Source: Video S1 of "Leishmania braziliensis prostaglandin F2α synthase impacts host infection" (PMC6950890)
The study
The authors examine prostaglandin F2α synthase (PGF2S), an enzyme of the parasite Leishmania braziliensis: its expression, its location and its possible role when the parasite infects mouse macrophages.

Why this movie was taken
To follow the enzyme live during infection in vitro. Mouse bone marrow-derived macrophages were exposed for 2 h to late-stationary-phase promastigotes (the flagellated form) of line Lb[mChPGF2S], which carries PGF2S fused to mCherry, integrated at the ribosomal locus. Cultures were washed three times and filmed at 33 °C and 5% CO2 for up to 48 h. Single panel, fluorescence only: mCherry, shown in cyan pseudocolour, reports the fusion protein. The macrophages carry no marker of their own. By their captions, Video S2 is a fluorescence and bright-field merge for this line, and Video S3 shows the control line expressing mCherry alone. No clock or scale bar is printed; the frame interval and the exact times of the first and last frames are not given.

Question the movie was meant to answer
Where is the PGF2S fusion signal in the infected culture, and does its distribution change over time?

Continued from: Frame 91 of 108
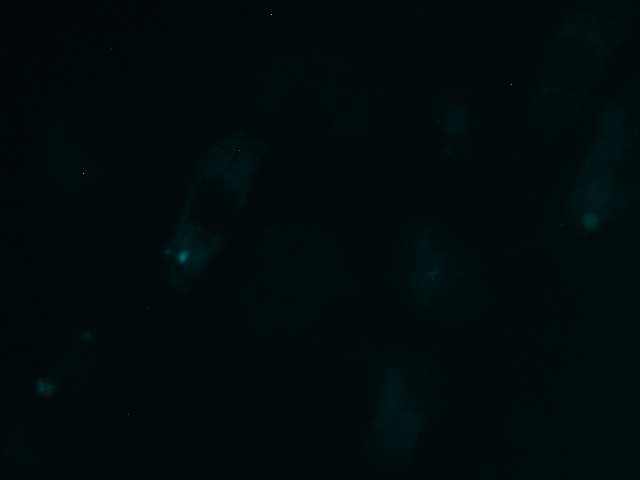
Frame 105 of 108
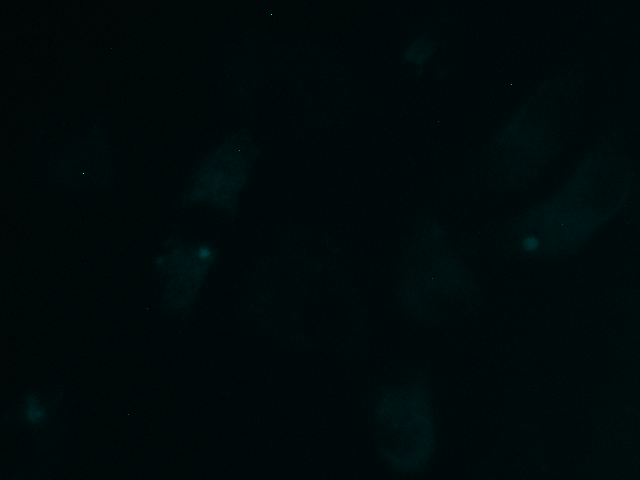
The surviving compact parasites are carried by moving macrophages. At right, the host pauses, then swings and extends toward the field's centre. The round body stays at its front end with similar size and only slightly lower brightness and no visible flagellum, consistent with an amastigote in a vacuole, though a surface-bound parasite or dead remnant could also ride along.

The host of the brightest parasite first shows cytoplasm all round its nucleus, then narrows abruptly, so that the nucleus again fills the cell's width and two lit parts remain. Bright field shows one nucleus and no division. The parasite shifts from the outer side of the lower part to the edge facing the nucleus, still compact. Its companion spot wanders separately, supporting a vesicle or fragment.

The macrophage at lower left draws back almost out of view and then returns, and its larger parasite still has a thin curved filament beside it. The plump pair's host loses some brightness but stays well above its level before they broke down. That makes the rise lasting rather than a passing blur from the parasites, although it does not identify the fluorescent molecule.

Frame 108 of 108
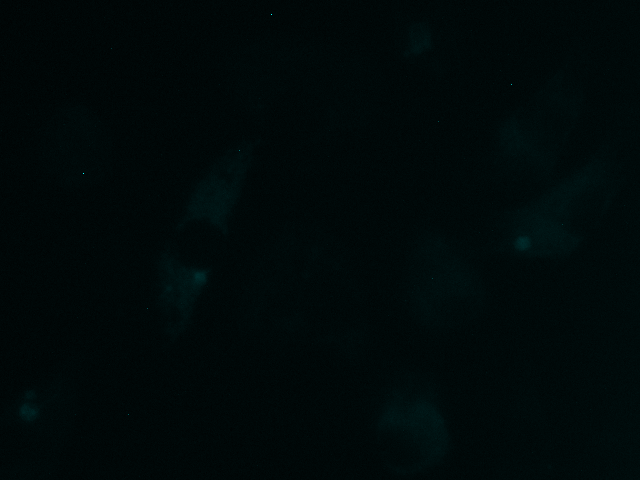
The movie ends with a few compact parasites riding in moving macrophages, and with a diffuse glow in the cytoplasm of hosts that have lost theirs. The host of the brightest parasite narrows and shifts, and the parasite moves with the edge of its lower part, looking briefly elongated before it is compact again, probably from turning. The host's single nucleus fills the dark gap. The companion spot moves down and fades, as a vesicle might.

At right, the round body draws back and then advances as its host changes shape. The lower-left macrophage holds a larger and a smaller body with a thin filament still curving from them, without showing division.

Across the movie, the fusion goes from filling promastigote bodies and flagella to a few compact bodies plus a weak, nucleus-sparing signal in several hosts, which rose as parasites broke up. Because the round body at right loses only about a quarter of its peak brightness while the brightest parasite loses most of its signal, bleaching alone does not explain the loss. mCherry stays fluorescent in lysosomes and can be cut from its partner there (PMC3931630), so this signal proves neither living parasites nor intact PGF2S. Hosts with faint cytoplasmic glow also occur in the mCherry-only movie, so the pattern is not specific to PGF2S.

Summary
*Leishmania* promastigotes enter macrophages by phagocytosis; survivors normally round up and shorten their flagella into amastigotes. PGF2S converts prostaglandin H2 to PGF2α, but this movie reports the fusion's location, not its activity. With 108 frames in at most 48 h, frames are no more than about 27 min apart.

At frame 1, PGF2S-mCherry fills mostly slender, flagellated parasites. The bright-field merge of this field (Video S2) shows nearly all of them already within macrophage outlines, moving with their hosts and around host nuclei. Many then break down: the lower-right group by frame 8, the two in the central macrophage between frames 10 and 22, the far-left promastigote between frames 28 and 31, and the plump pair between frames 63 and 91. The spotted promastigote fades between frames 49 and 77. The brightest parasite keeps a long flagellum along its host's nucleus until about frame 44, loses it by frame 49 and is compact by frame 77. The round body at right shows no clear flagellum of its own even early and stays unchanged. At frame 108 a few compact bodies remain, one with a thin filament, without clear parasite division.

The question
The fusion lies mainly in parasites, throughout bodies and along flagella (frames 1, 12, 22), and later in a few compact bodies (frames 77, 108). Its distribution does change: several macrophages gain a weak cytoplasmic glow that leaves the nucleus dark, and in the clearest cases it rises as their own parasites break up. In the central host it roughly doubles to triples from the opening frames to frame 22, while the cell stays flat. The plump pair's host rises about threefold between frames 63 and 91 and stays raised at frame 108, although that cell also rounds up.

This favours parasite-derived signal entering host cytoplasm or fine vesicles after breakdown. It does not show secretion by living parasites. mCherry persists in lysosomes and can be cut from a fusion partner there (PMC3931630), and some hosts in the mCherry-only movie (Video S3) also glow, so the signal need not be intact PGF2S. A parasite-free-looking cell in this field is only slightly above background, so autofluorescence is probably a minor part.

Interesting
1. Promastigotes with full-length flagella lie beside host nuclei for many frames (17 to 44) before one loses its flagellum and shrinks. Flagellar loss may lag well behind uptake. Confidence is good that they are associated with single hosts, moderate that they are inside. The flagellum becomes beaded before it goes, and the body loses most of its signal, so conversion and slow killing remain open. Confocal time-lapse with LAMP1 and viability markers would separate them.

2. Host glow follows parasite breakdown cell by cell, and one promastigote goes from intact to a clump between frames 28 and 29. I am fairly sure of the order in the central host, less sure in rounded hosts, and unsure what molecule glows. Immunoblots for full-length fusion against free mCherry, and antibody to PGF2S, would test it.

3. PGF2S-mCherry in the spotted promastigote alternates between spot, streaks and bar (frames 12 to 49). This could be an elongated compartment seen from different angles, or cytosol around dark organelles. An mCherry-only parasite also shows a bright spot, so PGF2S may not cause it. Flagellar-pocket, endolysosomal and glycosome markers would help.

